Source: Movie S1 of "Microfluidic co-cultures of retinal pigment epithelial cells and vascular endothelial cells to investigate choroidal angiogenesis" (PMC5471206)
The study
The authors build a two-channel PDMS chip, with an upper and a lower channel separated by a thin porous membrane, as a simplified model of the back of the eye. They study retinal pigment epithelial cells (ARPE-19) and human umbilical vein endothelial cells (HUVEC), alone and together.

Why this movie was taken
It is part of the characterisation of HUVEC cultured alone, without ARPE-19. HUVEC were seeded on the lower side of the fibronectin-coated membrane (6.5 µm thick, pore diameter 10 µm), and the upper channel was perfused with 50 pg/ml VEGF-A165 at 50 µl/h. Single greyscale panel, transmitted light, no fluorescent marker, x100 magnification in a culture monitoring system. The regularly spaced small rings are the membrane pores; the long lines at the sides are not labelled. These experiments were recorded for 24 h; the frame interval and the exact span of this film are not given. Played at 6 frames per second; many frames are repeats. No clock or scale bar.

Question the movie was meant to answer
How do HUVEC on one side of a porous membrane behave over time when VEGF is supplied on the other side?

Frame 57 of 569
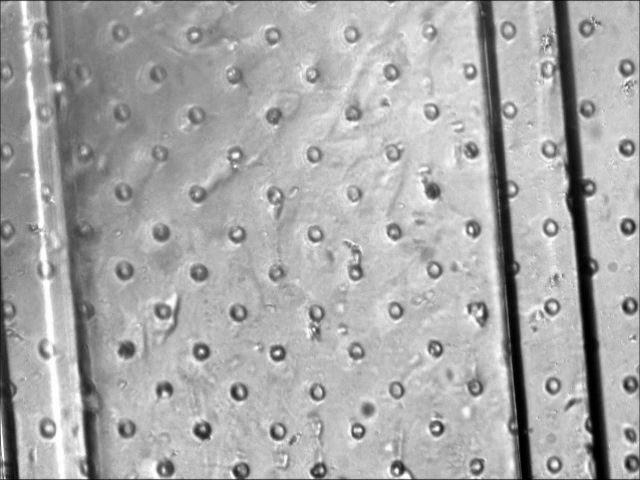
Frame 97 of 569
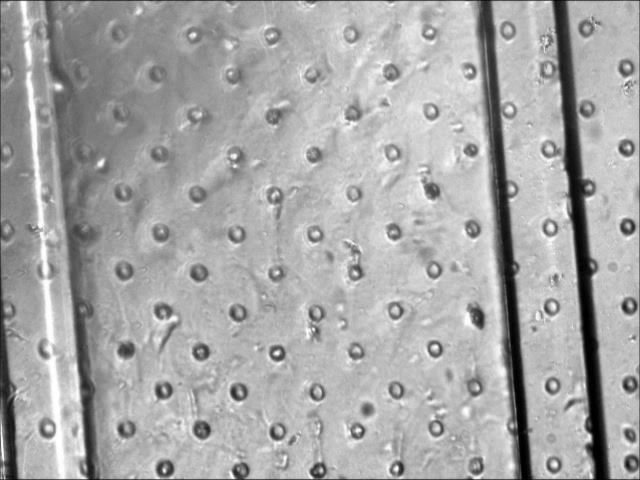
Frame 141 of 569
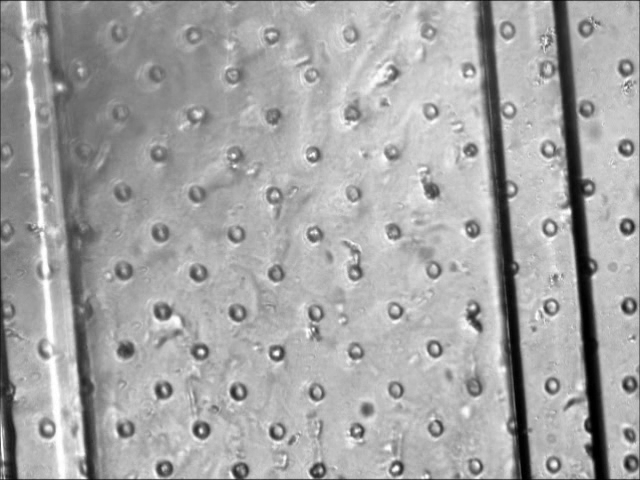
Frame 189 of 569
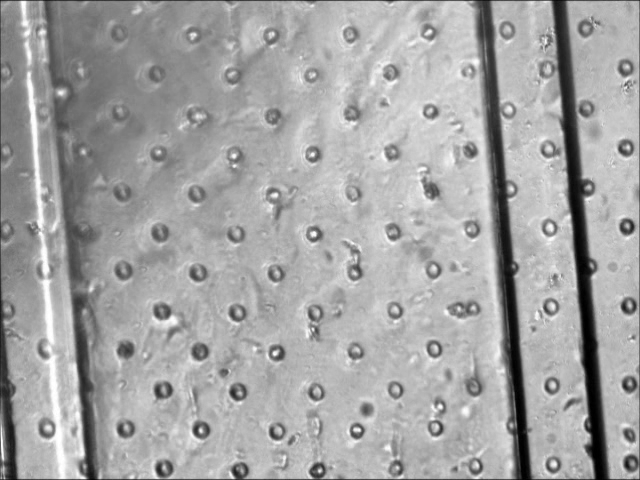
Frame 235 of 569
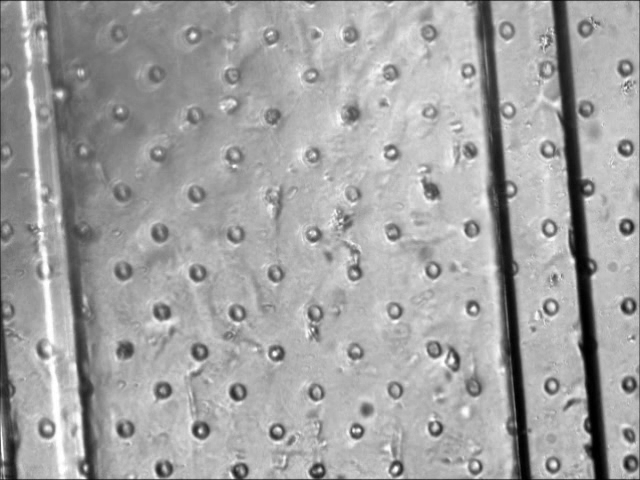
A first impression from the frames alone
Cells crawl on both lines of the wall pair, so they may occupy both channels. Seen: moving bulges and processes deform the outer dark line (57-97, 141-163, 211-293, 455), with a probable division there near 120 and a spindle at 479-504. The inner dark line also carries cells (390-406, 439), including one that reaches a membrane pore at 455. Inference: if the paired lines are the walls of two slightly offset channels, a cell gripping the inner line and a cell gripping the outer line are in different channels. This would be independent evidence that HUVEC are on both faces, by migration or by leakage at seeding. The strip would also be membrane open to one channel only, an in-frame comparison for VEGF access. Its pores are much steadier than those in the main channel. The two lines could instead be edges of one wall, so this depends on chip geometry.

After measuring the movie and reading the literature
Cells probably occupy both chip channels at start
In this one film the two channels of the chip appear shifted sideways by about 75 µm, leaving an edge strip open to only one channel on each side, and at least one cell is already present in each strip at the first frame, so the film probably does not start with cells on one face of the membrane only.

What is missing comes first. There is no z-stack, no labelled cell, no view of the upper channel at seeding and no second film, so the upper channel cannot be named and the route of the cells cannot be tested. Everything here is one chip and one field.

The chip should start with endothelial cells on the lower face of a porous membrane and VEGF above. The first reader saw cells crawling on both dark lines at the right and suggested these are walls of different channels.

The layout supports this. Pairing the far-left with the inner-right line gives 514 px; the left-inner with the outer-right gives 511 px; the other pairing gives 434 and 591 px. Pore spacing gives about 1 µm per pixel, and the paper shows channels about 500 µm wide with vertical walls. Two equal channels shifted by about 75 µm fit best. Line slopes did not help decide.

The cells respect the layout. Bulges sit on the left face of the outer line at 133 of 225 time points and of the inner line at 56, and on the right face of either at 0. Beyond the outer line almost nothing moves (0.017% of pixel-times against 3.1% in the overlap). One cell on the outer wall probably divides. One follows the inner wall down and then reaches a pore.

Each edge strip should be open to one channel only, and both (2 of 2) carry moving cells during the film. At frame 1 the count is small: one crawling cell in the left strip and one wall bulge in the right strip. Against an early start in the left-hand channel, its walls show no bulge in the first time points, the inner-right wall none until time point 91, and the lower left strip is empty until about frame 25. So cells in both channels during the film is likely (0.88), and at frame 1 probable (0.75).

How they got there is untested: a leak through 10 µm pores, or crossing before filming. The authors warn of the pore size, and claim crossing during VEGF exposure. HUVEC crossing 8 µm pores is published (PMC6131253). What remains new is only the in-frame check that the offset gives.

Strip pores are quieter (median 3.9, n=7, against 7.9, n=60; p=0.013), but two of the seven are not, and fewer cells live there. The published VEGF difference is not tested or overturned. The practical point is that an upper-channel count needs a time-zero baseline.

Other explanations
1. Both right lines are edges of one sloped or stepped wall. For: the spacing is similar left and right (about 79 and 77 px). Against: predicts widths 434 and 591 px where the chip is about 500 µm; Fig. 1B walls vertical; the strip holds sharp pores and crawling cells. Likelihood 0.06.
2. Cells slip between membrane and a poorly bonded slab, so all are in one channel. For: the bond is not visible. Against: almost no motion beyond the outer line (0.017%); 0/225 bulges on the right face of the inner line. Likelihood 0.05.
3. Inner-line cells are channel-B cells passing over or under the line. For: that flank is in the overlap. Against: one follows the line for about 30 time points. The left-strip cells do not depend on this.
4. Channel A was empty at frame 1 and filled by crossing during the film. For: wall bulges in A appear late and the lower left strip is empty until about frame 25. Against: one crawling cell in the left strip at frame 1. Likelihood 0.15.
5. Drift, repeats, compression. Against: control faces 0/225.
6. Leak or wrong-side seeding against active crossing before filming: not separable, about even.

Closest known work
PMC6131253 (opened in passages): HUVEC seeded only in the top channel of a two-channel PDMS chip migrated through 8 µm pores to the bottom channel, and the authors say they confirmed this was not due to seeding; MDA-MB-231 cells crossed 10 µm pores. Same: HUVEC on both faces of a porous PDMS membrane. Differs: staining after culture, not channel offset in a live film; not about a baseline at the start of a VEGF count.
PMC5471206 (source, opened): same chip; reports crossing, warns of pore size, no time-zero check found.
PMC12387213: listing only, not opened.
Left as new: only the use of the channel offset in this film to show cells in both channels at or near its start. Searches found no direct match, but they cover titles and abstracts only.

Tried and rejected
Line slopes as an independent test of pairing: they range over 0.081-0.094 depending on edge and fit, so not diagnostic and give no support. First edge tracking of the outer line was off-centre (79% missing; only 13/225 bulge time points); redone with correct centres (133/225). Assigning upper or lower by focus: the inner wall looks softer, but focus also varies across the field. Strip as a VEGF-access comparison: unusable without knowing which channel is upper, and with 7 and 4 pores. The refractile body near x=475, y=310 was not used because it lies in the overlap. Some edge-tracking stripes in a check are pores or tracking jumps, not cells.

